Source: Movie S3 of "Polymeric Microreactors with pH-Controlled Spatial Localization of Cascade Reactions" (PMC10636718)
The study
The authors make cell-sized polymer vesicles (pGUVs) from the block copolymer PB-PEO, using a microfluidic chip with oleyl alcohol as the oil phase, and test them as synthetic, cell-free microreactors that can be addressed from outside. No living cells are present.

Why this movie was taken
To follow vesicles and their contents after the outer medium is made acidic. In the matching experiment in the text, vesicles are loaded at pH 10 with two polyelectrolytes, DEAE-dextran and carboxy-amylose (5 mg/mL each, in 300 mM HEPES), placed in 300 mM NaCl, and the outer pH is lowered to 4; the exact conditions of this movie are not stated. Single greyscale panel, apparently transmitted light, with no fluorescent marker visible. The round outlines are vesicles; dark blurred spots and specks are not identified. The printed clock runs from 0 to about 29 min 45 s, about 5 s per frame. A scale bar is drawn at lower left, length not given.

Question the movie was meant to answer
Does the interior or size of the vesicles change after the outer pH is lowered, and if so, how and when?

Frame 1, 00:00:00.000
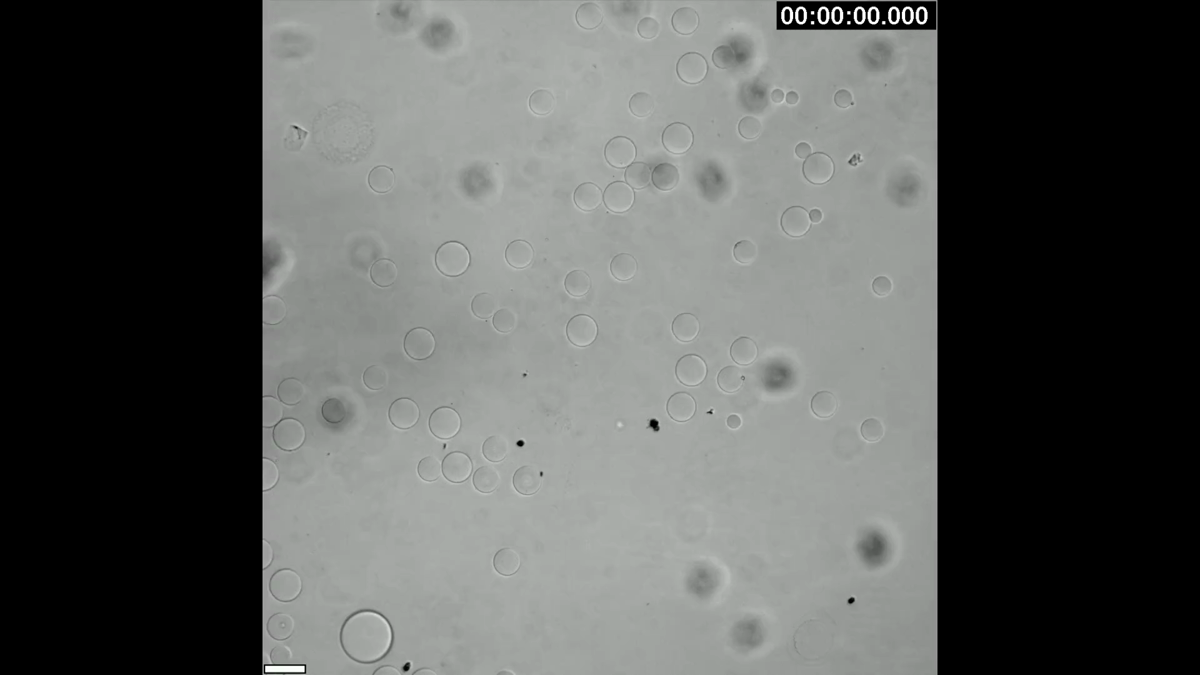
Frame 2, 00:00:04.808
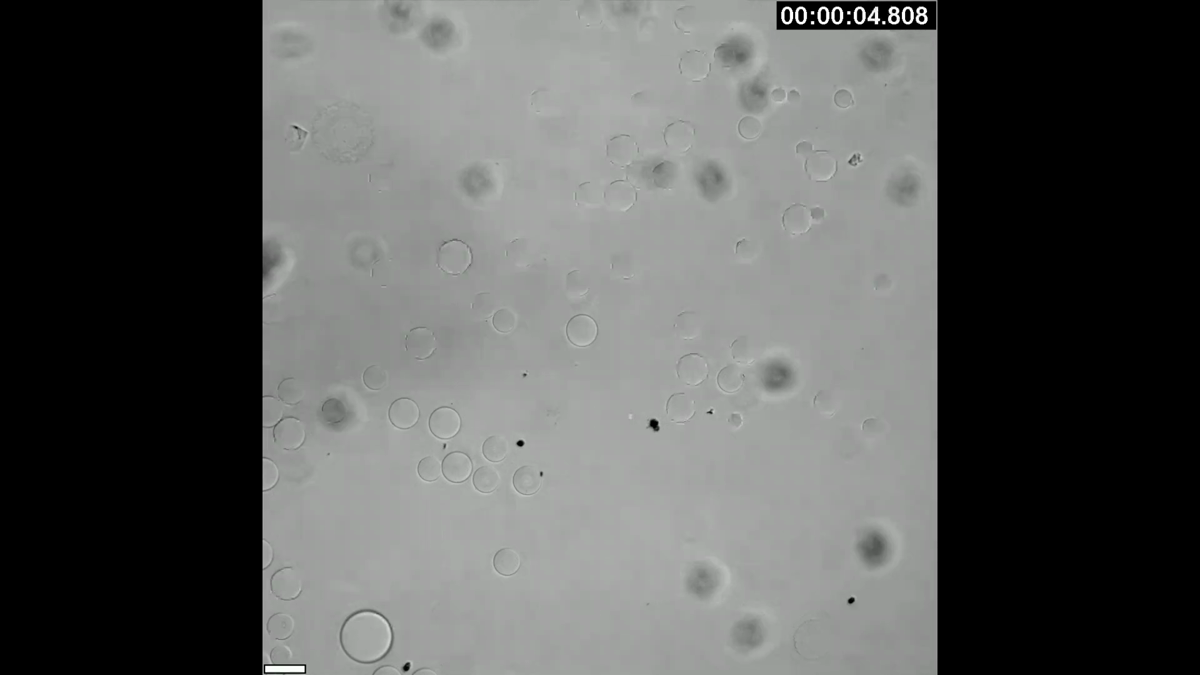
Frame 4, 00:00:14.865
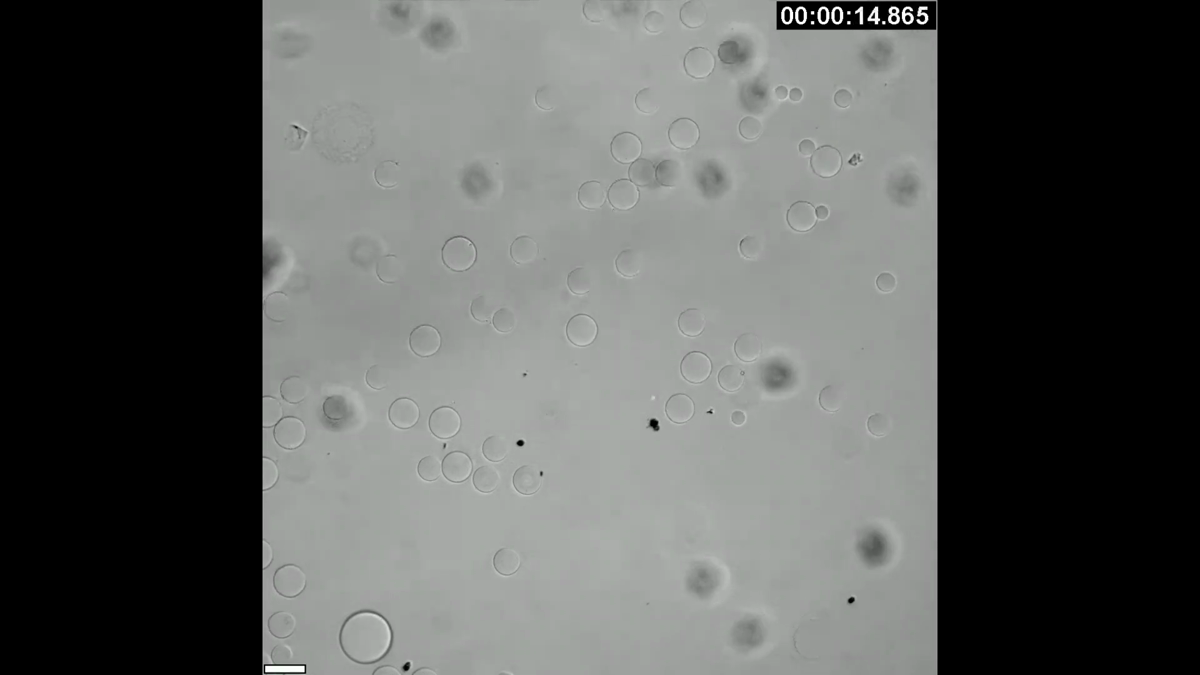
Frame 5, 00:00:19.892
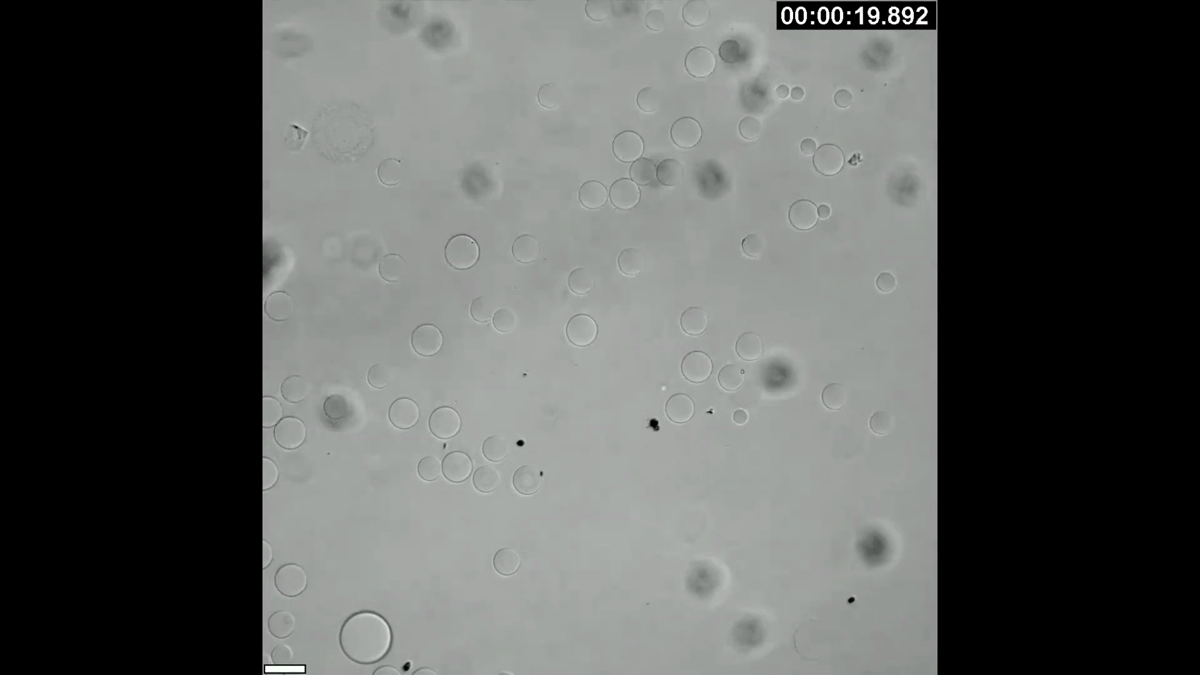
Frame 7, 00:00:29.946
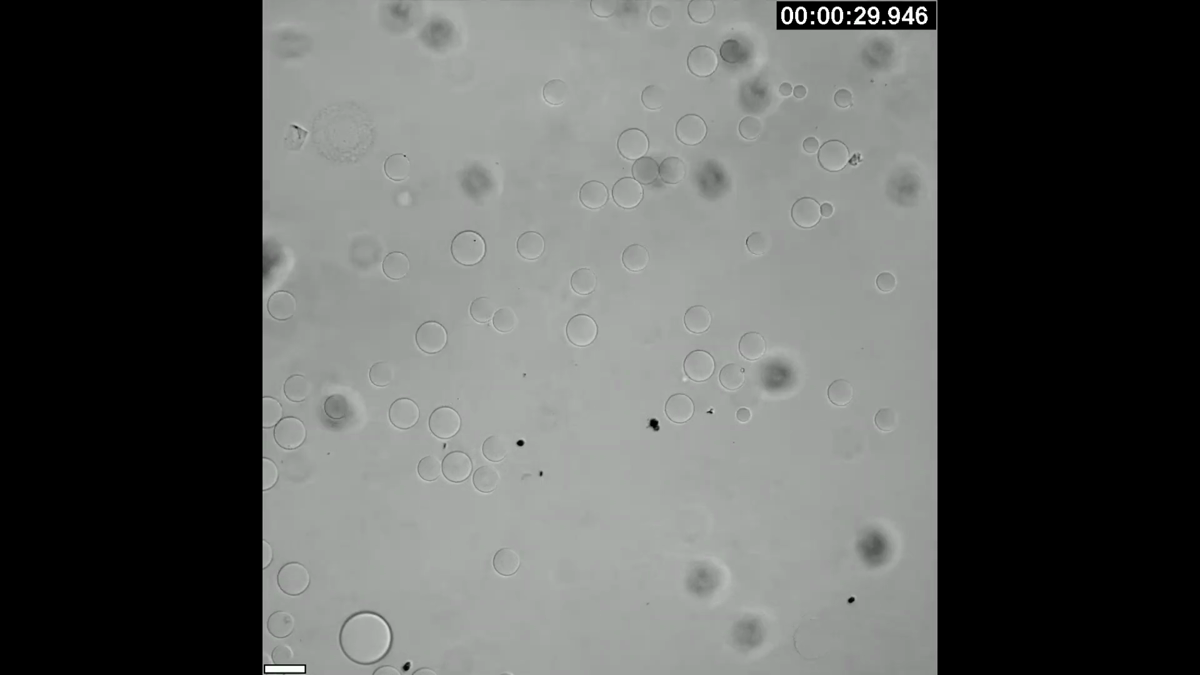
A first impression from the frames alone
Vesicles lose about a quarter of their volume yet stay round: where does the membrane area go?. The notes record diameters falling 7-10% while outlines stay smooth and circular. By geometry a sphere that narrows this much loses about 14-19% of its surface area as well as 20-28% of its volume. A closed membrane of fixed area should instead go slack, and a slack shell resting on the floor should flatten and widen in projection. No flattening, wrinkling or large bud is seen. Either the membranes were stretched at the start, or area is being stored out of sight. Possible stores are inward tubes or buds, a thickened or oil-swollen membrane, or a residual oil/copolymer reservoir. The companion movie cited in the summary reports settled shells widening again, so the store would have to be reversible. The notes treat shrinkage only as water loss.

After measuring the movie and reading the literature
Shrinking polymer vesicles stay round, hiding membrane area
In acid, all eight polymer vesicles that could be cleanly measured narrowed by 6-10% yet stayed round, and thirteen measured in the follow-up movie widened again by 12%, so their membrane is probably stretched or stored out of sight, although neither was seen.

When acid reaches these oil-templated polymer vesicles they shrink, turn grainy, and the grains merge into one droplet. The reader asked where the membrane goes. The tests that would settle it, a height measurement and a labelled membrane, do not exist in the material, so the destination stays inferred.

What is seen is solid within its counts. In the acid movie 8 of 8 cleanly tracked vesicles narrow, by a median 7.2% in radius and 10% for the largest. If spherical, they lose a median 14% of area and 20% of volume; 'about a quarter' holds only for the largest. Rim deviations beyond an ellipse stay near or below 0.3% of radius, though the lowest modes are slightly larger in the shrunken state. The method recovers an imposed 7% shrinkage and 5% squash, a static ring keeps its size, and in the one usable touching pair the centre distance follows the fitted radii. This is true width.

In the high-pH movie of the same field 13 of 13 clean tracks widen by 12.2%, or 26% in area. Six of these were matched to vesicles of the acid movie, and all six ended wider than they had begun there. Whatever takes up the area can return it.

A vesicle of fixed area that lost a fifth of its volume should flatten and widen, or lie elongated. Standing upright could hide narrowing only with almost no volume loss and perfect alignment.

Two serious answers remain. Stretch relaxing is enough for the acid movie alone, whose median change is within the roughly 20% rupture strain of similar oil-free membranes; the 26% swing of the second movie is beyond it. But this polymer is shorter and holds oil, and I measured only survivors. The alternative is storage in folds, buds or an oil/copolymer pool too small to see. I favour storage, mixed with stretch, at about 55% against 35% for stretch alone. Against it, no store is visible and the large vesicle's rim does not thicken at this resolution.

The paper reports and plots the shrinkage and recovery and attributes them to osmolality. It measures about 1% residual oil. I found no discussion of membrane area. The nearest paper opened shows lipid vesicles storing and returning area through visible invaginations. What is left as new is a polymer case with no visible store.

Confocal stacks of a labelled membrane through one pH cycle, comparing oil-rich and oil-poor vesicles, would decide it.

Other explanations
1. Elastic pre-stretch that relaxes, about 35%. For: outlines round and smooth at both ends; S3 alone (14-16% area in the median) is within the published 20% limit; no store is visible. Against: the S4 swing is 26%, implying about 23 mN/m at 89 mN/m modulus, against rupture tensions of 9.4 to about 20 mN/m (inference). Caveat: those polymers are longer and oil-free, and oyl alcohol may change both modulus and limit; my clean tracks are survivors, and bursting was not counted.
2. Vesicles become taller as they narrow, about 5%. Width 0.928 at fixed area needs an upright aspect of 1.24 and only 1.2% volume loss. Not excluded directly. Every counted vesicle would have to stand upright, since none shows an elongated outline.
3. Membrane lost to solution, about 4%. Against: six matched vesicles regrow to 2.5-6.1% beyond their S3 starting radius, and the paper reports at least four cycles.
4. Refraction, focus or scale, about 1%. Against: static ring, blur control, and contact distance in one pair.

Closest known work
Nearest: PMC10859933 (opened). Lipid GUVs in osmotic cycles shrink from about 20 to 17 um by storing area in invaginations of about 2 um, then regain 10.6% in radius as some are resorbed; the authors also argue stretch cannot account for it. Same: size of radius change, reversibility, area argument. Different: lipid, sugar shock, buds seen, flattened base. Left as new: round PB-PEO/oleyl-alcohol vesicles doing a similar swing with no visible store.
PMC4813965 (opened): PBd33-PEO20 modulus 89 mN/m, rupture strain 0.20; supplies the stretch limit, no deflation.
PMC13173656 (passages): PB-PEO/oleyl alcohol polymersomes keep 1-6% oil and are more fluid; no area analysis in passages read.
PMC9440086 (passages): permeable polymersomes with triggered coacervation and osmotic volume tests; no area storage in passages read.
PMC7187140 (passages): reversible pH coacervation in lipid vesicles; no shrinkage analysis in passages read.
Abstract only: PMC11214096, deflated lipid vesicles form nanotubes and double-membrane sheets at condensates; PMC5007325, polymersomes deflate to bowls, the opposite outcome.

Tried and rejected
Measurements against or not helping my reading: largest-vesicle rim width does not change (2.1-2.4 px); rim modes 2-3 are slightly larger when shrunken; S3 area loss alone fits stretch; radius rebounds about 1% late in S3; my shrinkage is smaller than the paper's; blur can move a radius up to 3.1%.
Excluded tracks: two first trackers timed out. In a check, S3 tracks failing the cuts gave ratios from 0.923 to 1.089; several had ellipticity 0.08-0.19 and poor rim coverage, probably locking onto granules or neighbours, but they were not each inspected. Some S4 failures gave 0.92-0.95 for the same probable reason. The largest S3 vesicle was followed in S4 only to frame 97 (23.2 to 24.5 px).
S5 disc radii: 3 of 48 tracks, not used. Two other contact pairs unusable: one never touched, one matched the same vesicle twice.
Side result, not scored: 43-66% of radius loss precedes visible granules in 6 of 6 vesicles (onset chosen by eye), so granules visible in bright field lag the shrinkage. Sub-resolution phase separation is not excluded.

